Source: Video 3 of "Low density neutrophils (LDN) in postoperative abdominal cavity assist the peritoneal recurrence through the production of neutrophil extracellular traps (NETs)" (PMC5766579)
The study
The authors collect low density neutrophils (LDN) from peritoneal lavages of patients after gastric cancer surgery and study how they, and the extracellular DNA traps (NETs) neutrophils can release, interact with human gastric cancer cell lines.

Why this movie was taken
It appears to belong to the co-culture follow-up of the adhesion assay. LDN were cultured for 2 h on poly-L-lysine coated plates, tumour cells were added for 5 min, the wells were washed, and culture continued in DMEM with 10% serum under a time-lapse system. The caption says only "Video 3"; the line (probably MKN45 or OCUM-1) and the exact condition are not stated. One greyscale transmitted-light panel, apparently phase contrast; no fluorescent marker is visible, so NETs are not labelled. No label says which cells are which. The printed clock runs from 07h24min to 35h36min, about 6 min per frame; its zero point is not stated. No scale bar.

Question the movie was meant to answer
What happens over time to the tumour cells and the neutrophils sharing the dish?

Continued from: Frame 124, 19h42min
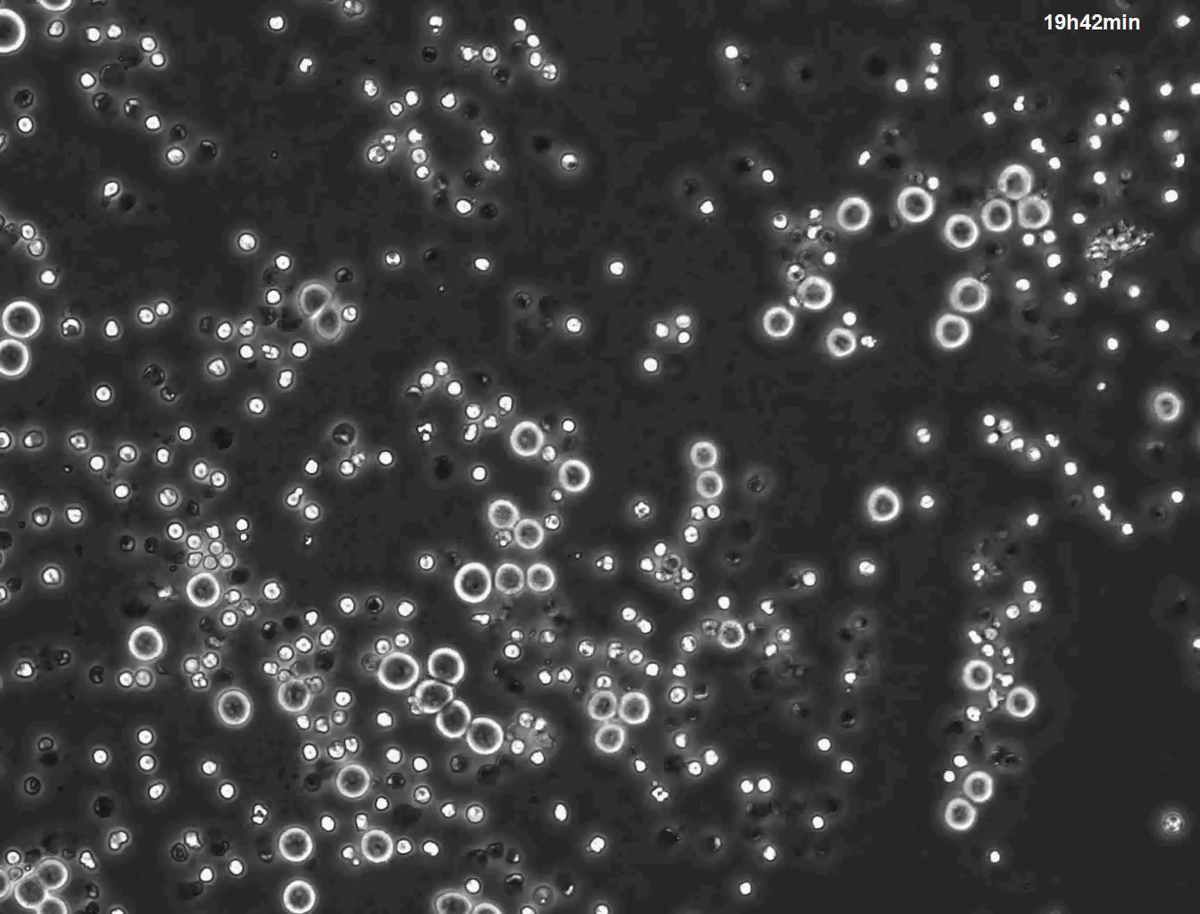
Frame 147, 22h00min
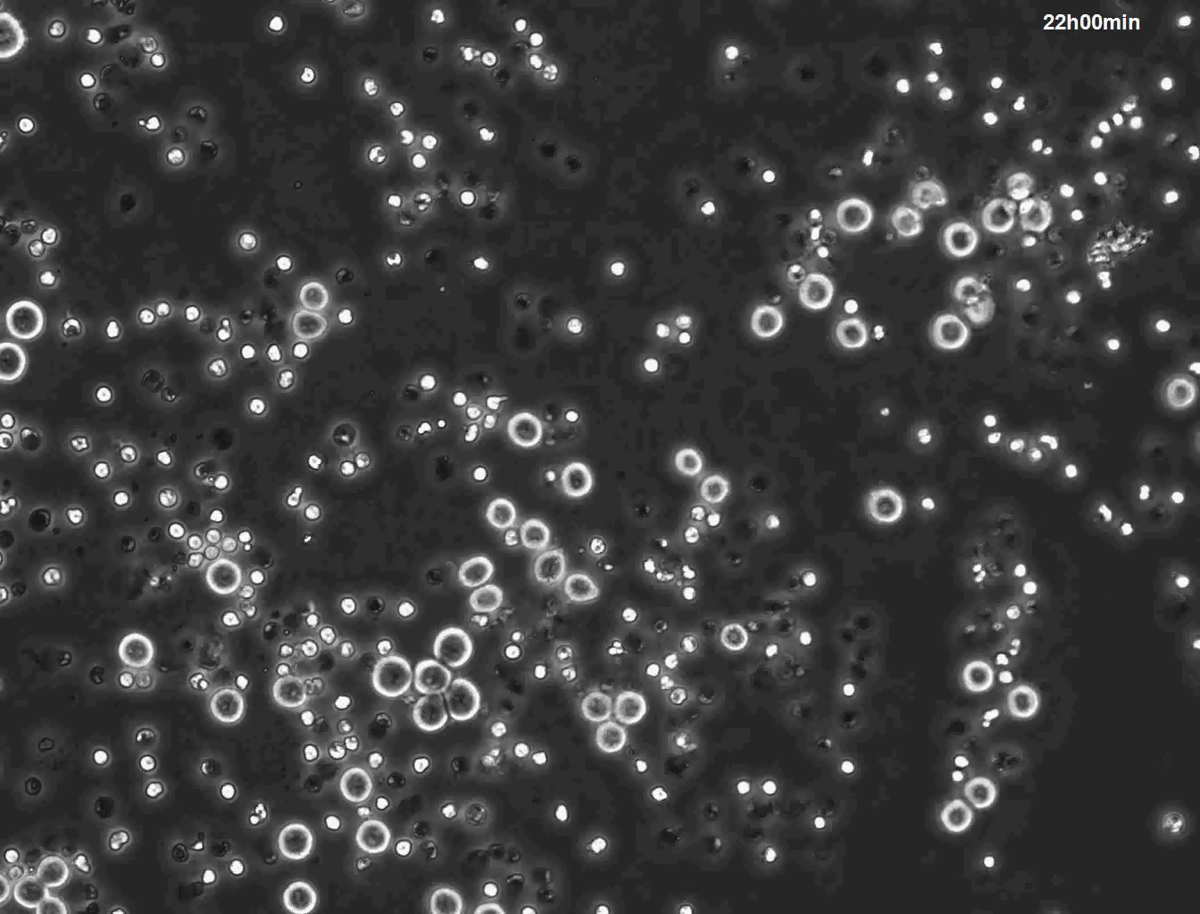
The tumour cells divide in quick succession, mostly in the upper-right group. The top cell of the trio there lengthens at 20h48 and is two bodies by 20h54; a cell below the trio is two bodies by 21h00. Both pairs then look uneven and very bright, with overlapping outlines, through 22h00. One daughter probably lies partly on top of its sister or neighbours, because weak attachment lets it rise off the dish. Damage cannot be excluded while they overlap, but each began with a clear cleavage. Another round cell in the group pinches at 21h54 and is two rough bodies by 22h00, probably late cytokinesis with cortical blebbing. The large cell left of the central row also becomes two by 21h54.

Elsewhere, the central row breaks up: one cell joins the pair above, while its neighbour flattens into a spindle, touches the new chain and partly rounds. Cells of that pair carry small surface blebs at 20h12 and around 21h00 without dividing. The five-cell chain folds into a compact cluster, probably because adhesion and cortical contraction increase cell-cell contact.

The granular knot beside that chain loosens. Bright neutrophils also become fewer across the dish in steady focus, from roughly 290 near the start of this interval to about 240 near its end, so they are dying or being cleared one by one. Engulfment is still not visible.

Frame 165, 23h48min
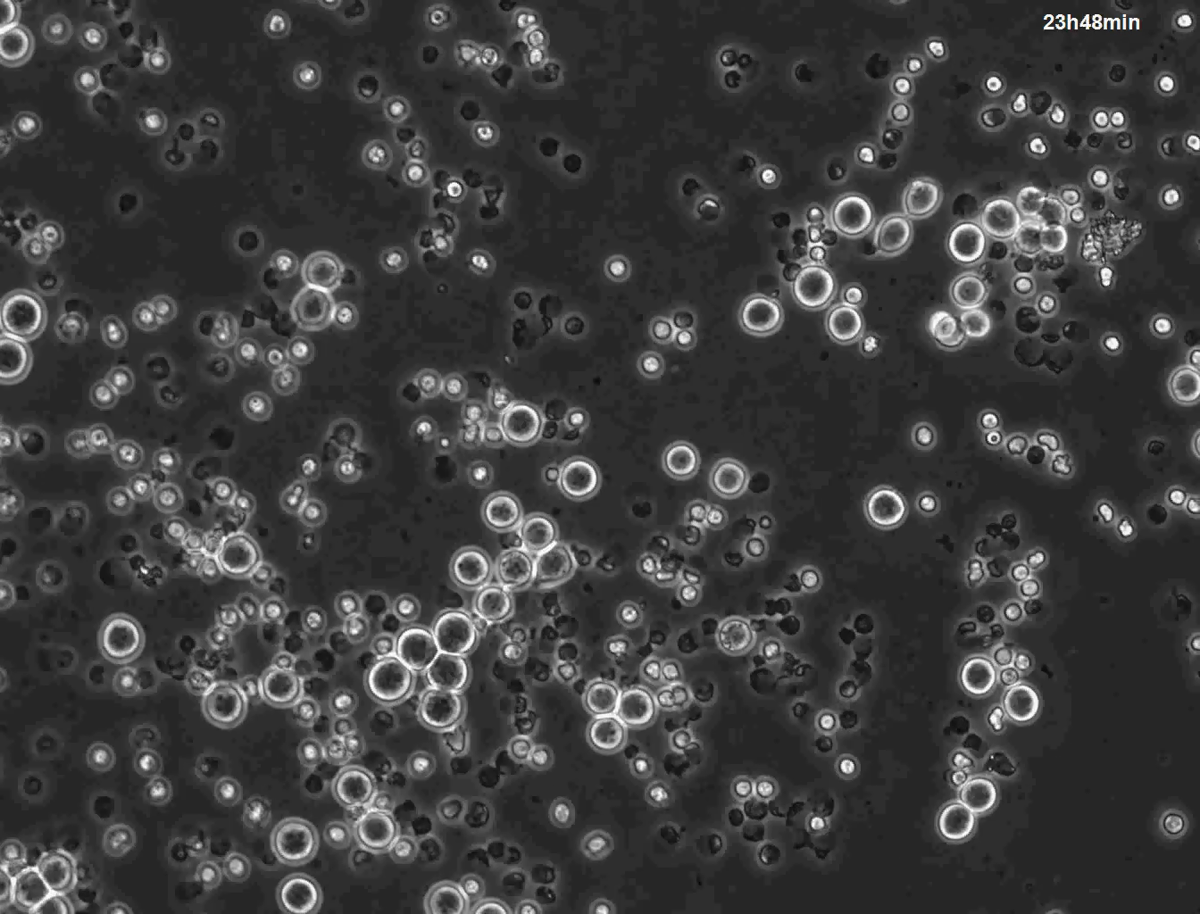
The upper-right tumour cells go on dividing, and their bright, uneven bodies turn out to be daughters lying over one another. The newly divided rough pair smooths by about 22h12, supporting cortical blebbing during cytokinesis. The right-hand cell of the trio cleaves at 23h06. At the same moment a ring-shaped neighbour below lengthens, then becomes a compact, bright mass; from 23h36 it is seen as two overlapping round bodies, so it too has divided rather than died. The pair that cleaved at 21h00 has also come apart into two cells by 23h48. With weak attachment, sisters probably pile up briefly before finding room on the dish.

In the centre, the inner cell of the five-cell cluster moves to its edge while contacts are kept. The adjacent pair and row draw in, making a nearly continuous aggregate of about eleven cells. Weak, renewable adhesion plus contraction could explain this better than rigid NET tethering.

Most surviving neutrophils hold their places. Their sudden ringed look and many of the newly visible dark bodies follow a refocus at 23h36, so they do not show a sudden wave of death. Gradual death is real, however: refractile neutrophils had already thinned to about 210 by 23h30, before the refocus.

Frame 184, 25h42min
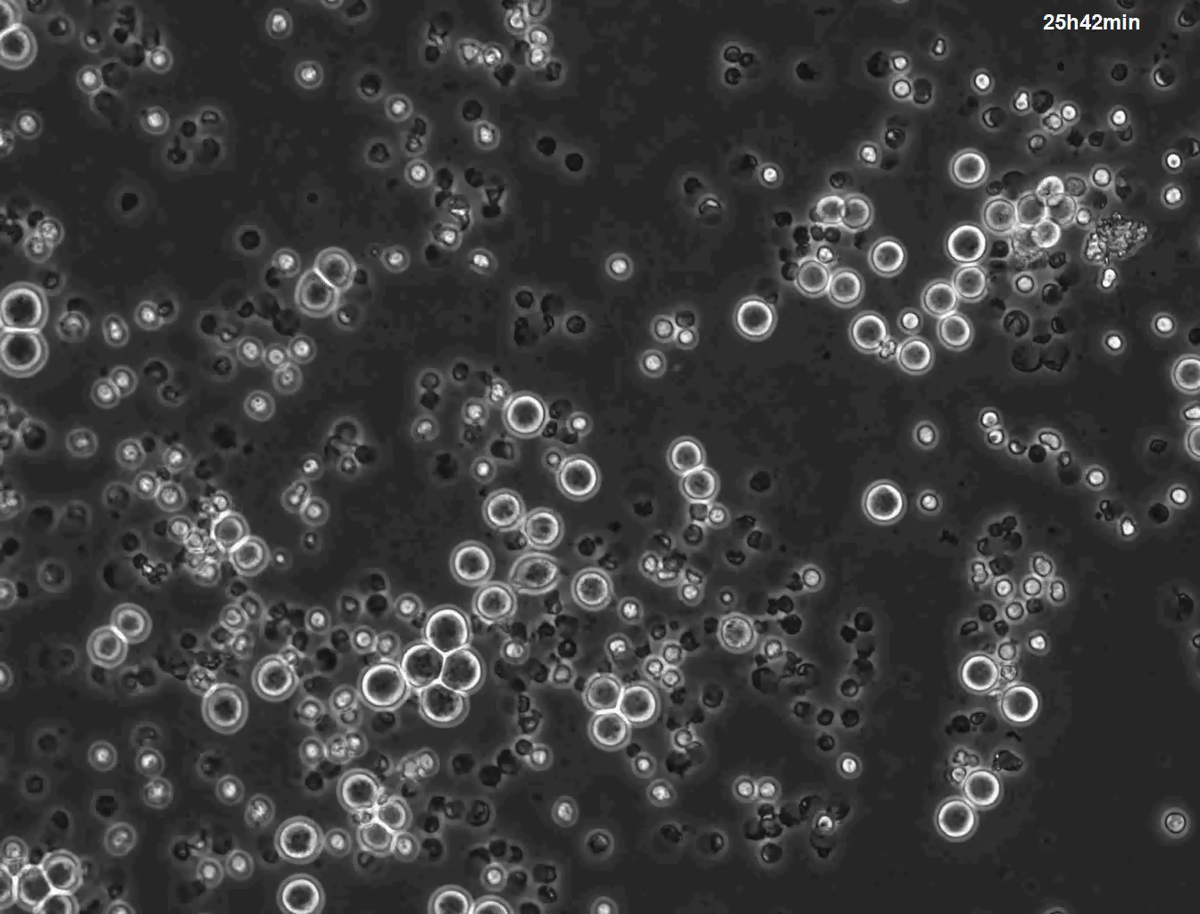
The tumour cells divide in quick succession over these two hours, and the crowded upper-right cells sort themselves out. The large cell at that group's left edge is two bodies by 24h00, smooth by 24h06. Its neighbour above becomes rough at 24h18 and is two cells by 24h36. At the edge of the crowded cluster, another large cell is a smooth and a rough body at 24h12, and both are smooth by 24h36. The overlapping daughters beneath come apart and spread into a row of smooth cells joining the arc by 25h42. Elsewhere, the cell beside the left neutrophil cluster splits by 24h24, an isolated one by 24h36 and another in the lower group by 25h36.

One upper-right cell blebs over its whole surface at 24h30 to 24h36 and is smooth by 24h42 without dividing, so such roughness is brief and does not by itself mean mitosis or death.

The central aggregate loosens again. One cell leaves and another flattens into an oval, while two single cells nearby join, consistent with renewable adhesion rather than fixed tethers.

One uncertainty remains: a pale, granular area develops within the crowded upper-right cluster. It could be a dying tumour cell, neutrophil debris or overlap. Refractile neutrophils fall from about 185 to 140 in steady focus, so their death continues while tumour numbers rise.

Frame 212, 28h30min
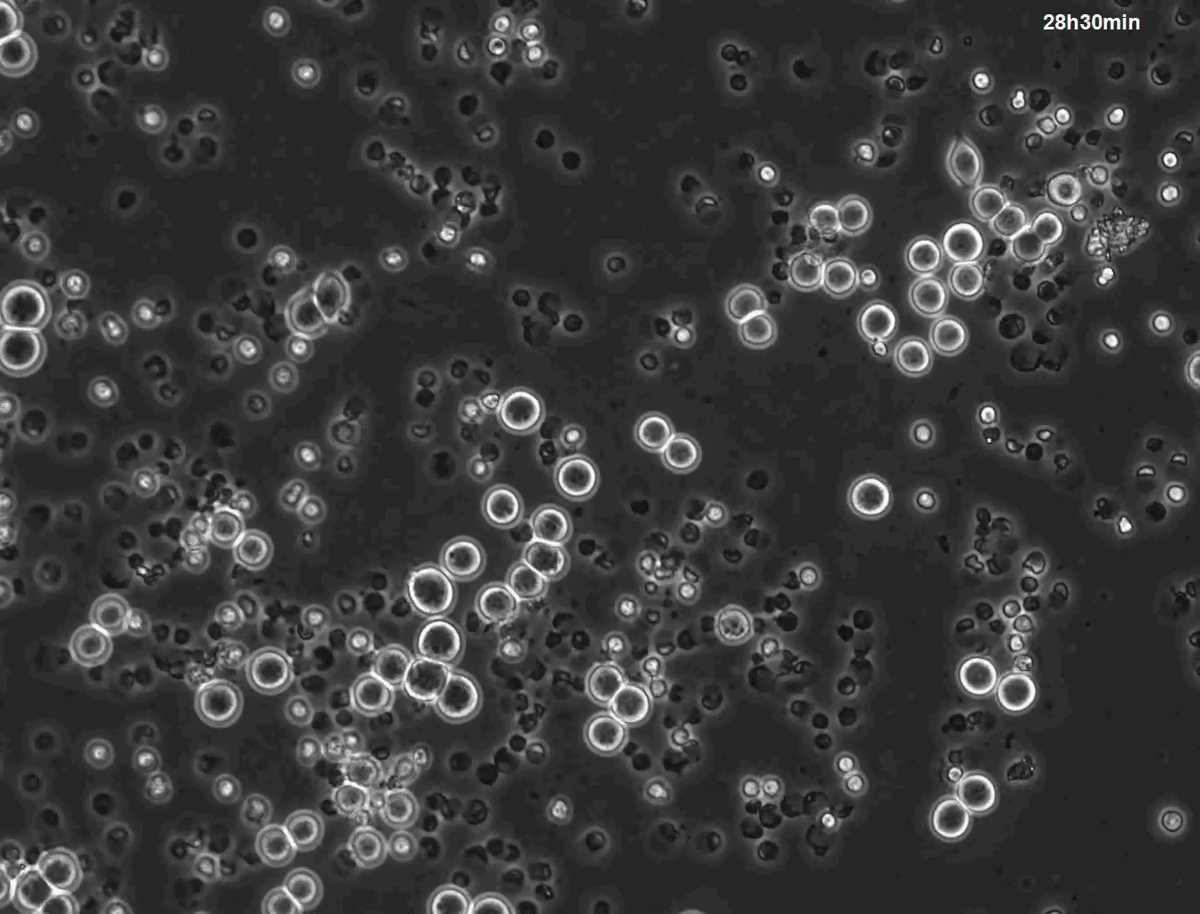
The tumour cells keep multiplying while the remaining neutrophils die around them. The large cell beside the central four becomes two bodies by 26h36, as does one in the lower-left pair; the other of that pair divides by 27h54 and the isolated cell near the upper-right group by 28h18. A cell among lower neutrophils turns rough at 27h36 and is clearly double soon after, fitting cytokinetic blebbing. One upper-right cell is rough at 27h00 and smooth by 27h12 without dividing.

Most neutrophils are now phase-dark or faint ghosts, including isolated ones; only about 100 remain refractile by 28h30, down from about 140 in these three hours. Neighbours and tumour cells stay bright and the focus is steady, so the cells themselves have changed. Loss of refractility means the cell body has emptied. Unclaimed apoptotic neutrophils lose membrane integrity and lyse in other work [PMC4979515]; NET release is another possible route.

The pale area in the upper-right cluster gives way to an arc of mostly smooth cells, weakening the case for tumour death there. A neighbour stretches into a spindle, while the spread central cell peaks about 26h36, then contracts into a chain, so spreading remains reversible.

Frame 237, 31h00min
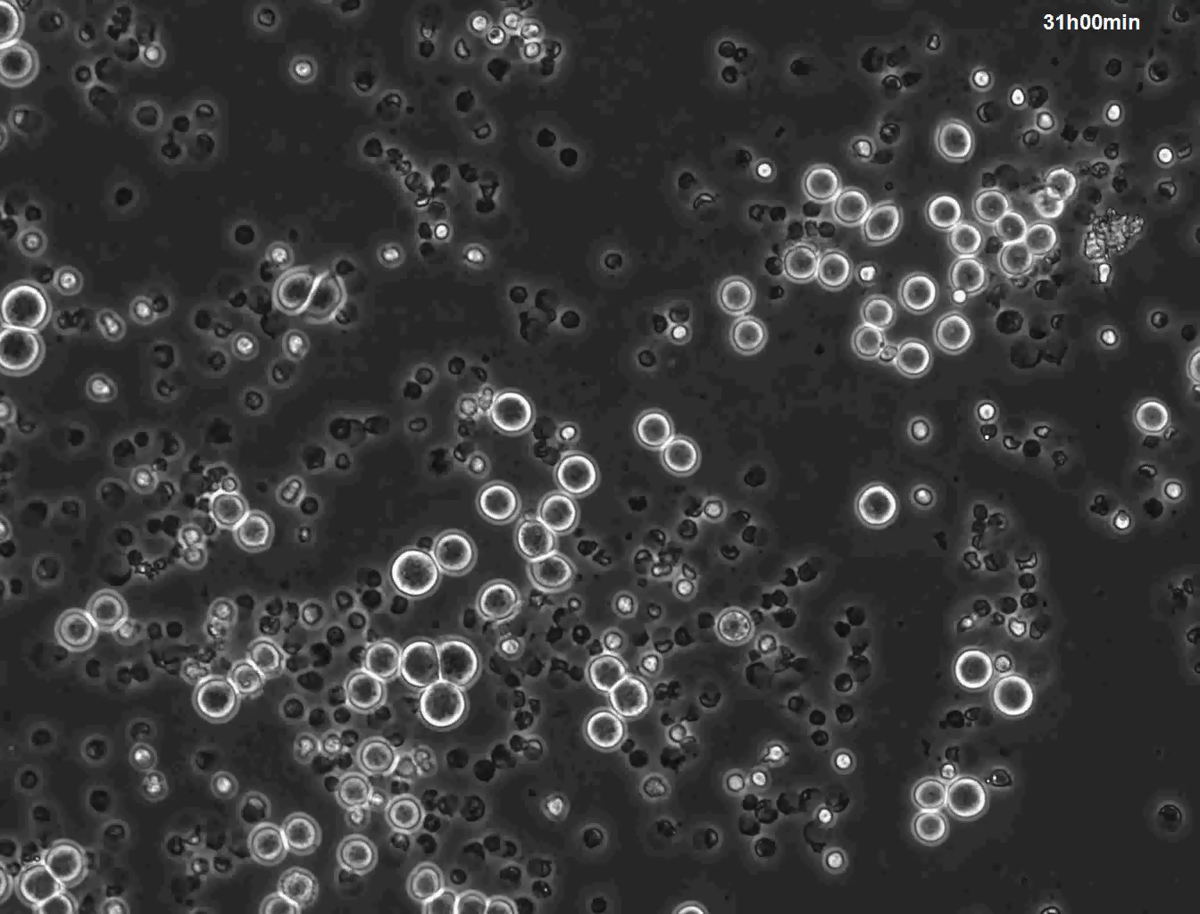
The tumour cells keep dividing among increasingly dead neutrophils. One lower-right cell is two bodies by 29h36, making a group of three. In the upper-right group, a cell beside a neutrophil is two by 30h18 and the large one by 30h36. The large cell's lower daughter is rough at first but smooth by 31h00, again fitting cytokinetic blebbing. The larger cell of a left-hand pair divides last, at 31h00. Nearby at the upper right, one cell becomes two bodies at 28h48 to 28h54; they stay bright and uneven at 31h00 because the daughters overlap, as earlier stacked pairs did. Another blebs all over at 29h54 and is smooth by 30h06 without dividing.

Contacts stay exchangeable. One cell leaves the upper-right chain between 29h18 and 29h48, elongates and joins a neighbouring pair, while the spindle rounds by 29h18 and becomes oval again. The central triangle of cells rotates without separating, so neither death nor tethering immobilizes it.

Most neutrophil remnants stay fixed and phase-dark, but at least one small cell is alive and motile. From 30h06 it crawls as a thin, bending body between the upper-right tumour cells, covering about six tumour-cell diameters in under an hour, then rounds up against one of them by 31h00. It is probably a surviving neutrophil; the tumour cells it passes are unharmed.

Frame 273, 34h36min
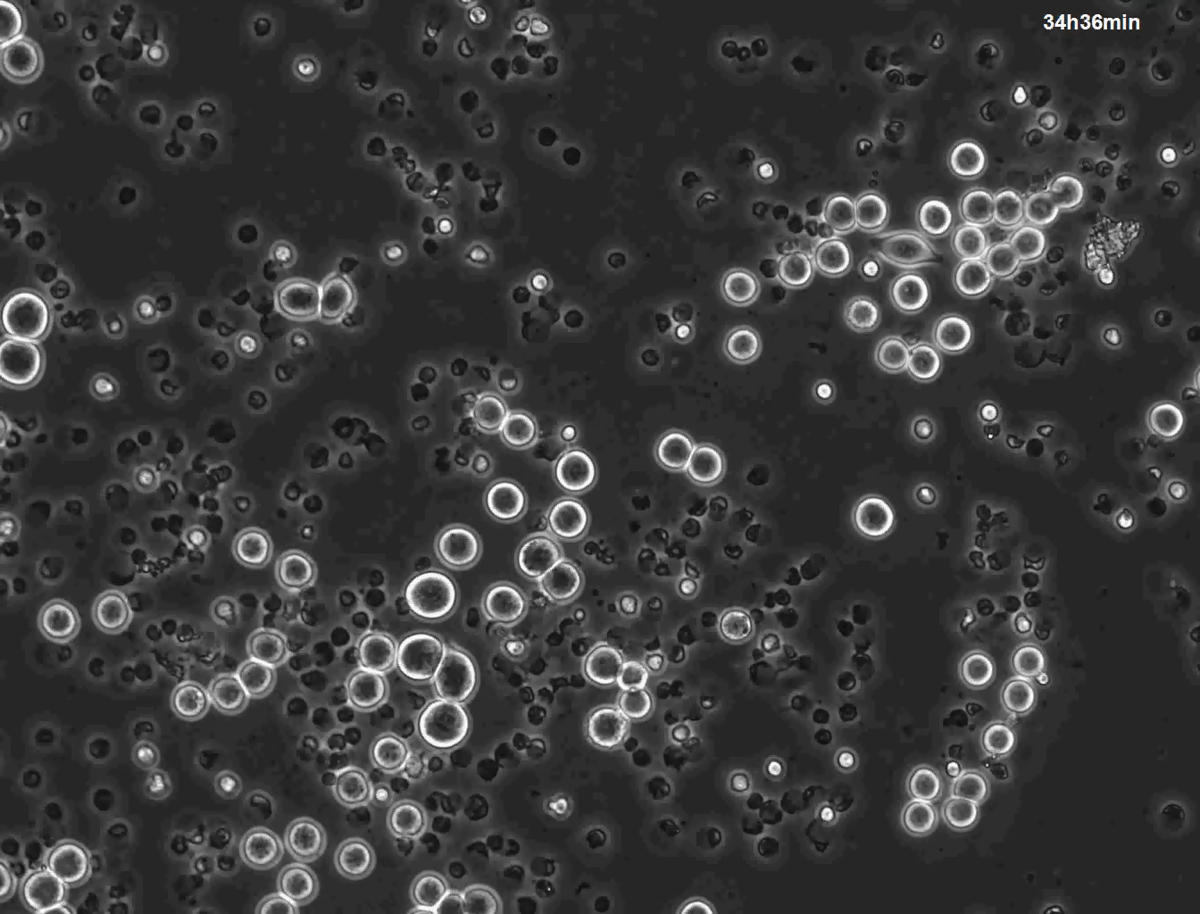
The tumour cells are still dividing, in places faster than before, while the neutrophils around them stay mostly dead. In the lower-right group all three large cells divide: one of the upper pair at 31h24, its partner at 32h06 and the largest of the trio by 32h18, so five cells become eight, all smooth afterwards. The large cell at the head of the central column is also two by 32h12, and one in the lower-left trio turns rough and double by 32h48, then smooths into a chain of four.

In the trio right of centre, blebbing comes without cleavage. The middle cell blebs at 31h24, is smooth by 31h42, and divides only at 34h18. The lowest blebs all over at 33h18 to 33h24, is smooth by 33h30, and is slightly rough again at 34h36. Reversible cortical contraction, perhaps in cells nearing mitosis, could explain this. The end cell of the lower-left chain, born at 32h48, is rough again from about 34h12.

The overlapping upper-right daughters come apart into smooth neighbours. Nearby, one cell stretches, contracts and stretches again, and two left-hand pairs loosen. Neutrophil remnants barely move, but a small elongated cell again creeps among the upper-right tumour cells around 31h24 to 31h54. No tumour cell is visibly lysed.

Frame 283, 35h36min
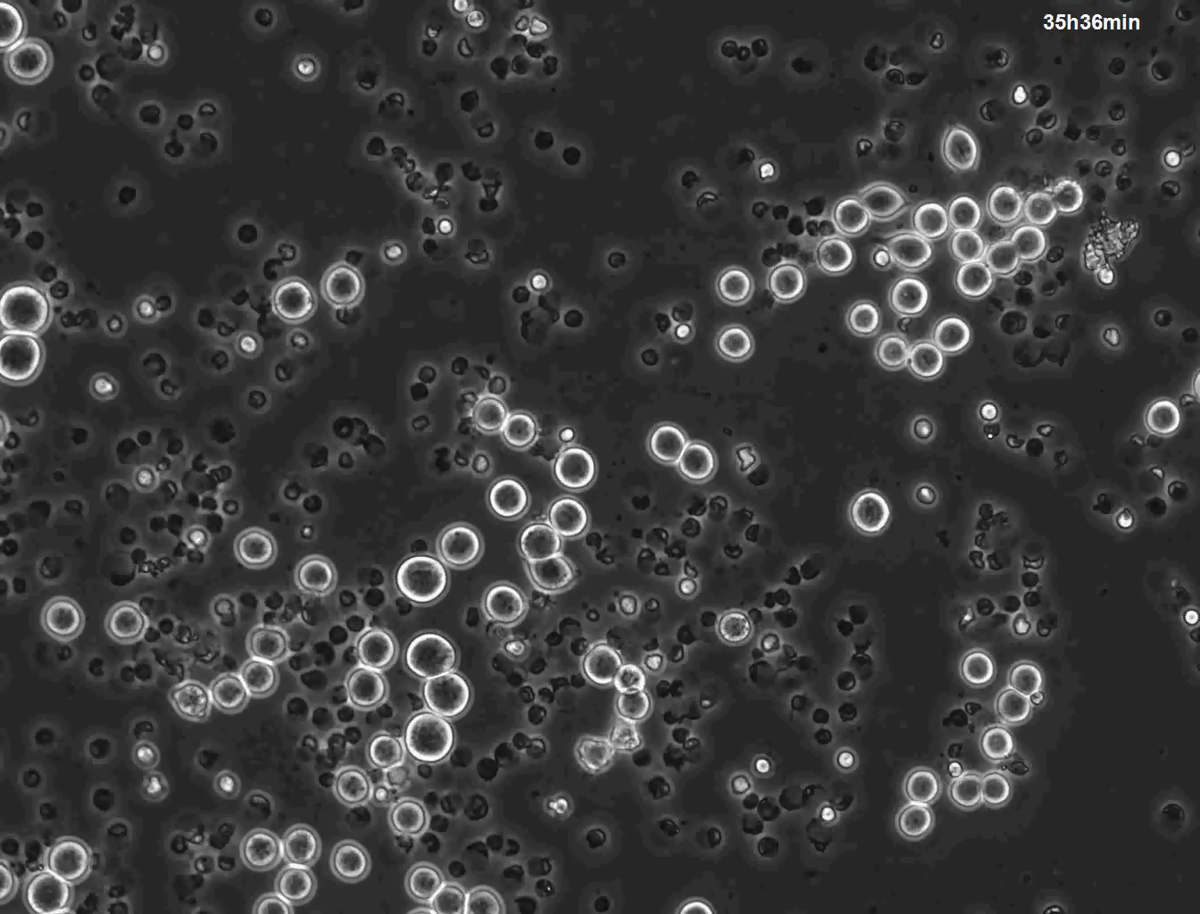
The tumour cell right of centre that blebbed earlier now appears to divide, so that roughness did not stop its cycle. It smooths by 34h48, moves away from its neighbours and stays round until 35h24. At 35h30 it is pinched, and by 35h36 it is two rough bodies, most like late cytokinesis; the movie ends before they smooth, so death is not excluded. The end cell of the lower-left chain stays rough throughout without splitting. It was born less than three hours ago, so a second mitosis is unlikely; prolonged blebbing or early damage fits better.

Upper-right tumour cells keep spreading reversibly: one spindle lengthens, then shortens, while two round cells stretch. The isolated left-hand pair, together for many hours, separates, again arguing against rigid tethering.

A small bright cell crosses open space from 34h42 and reaches a central tumour pair by 35h06. It stays round on the way, so drift is possible, but at 35h30 it elongates and then becomes angular, as a live, attaching leukocyte would. It is probably one of the few surviving neutrophils; only about 50 small cells remain refractile, and most remnants stay put. Overall, tumour cells outlast and outgrow the neutrophils; whether neutrophils or NETs aid that growth needs a tumour-only control and DNA labelling.

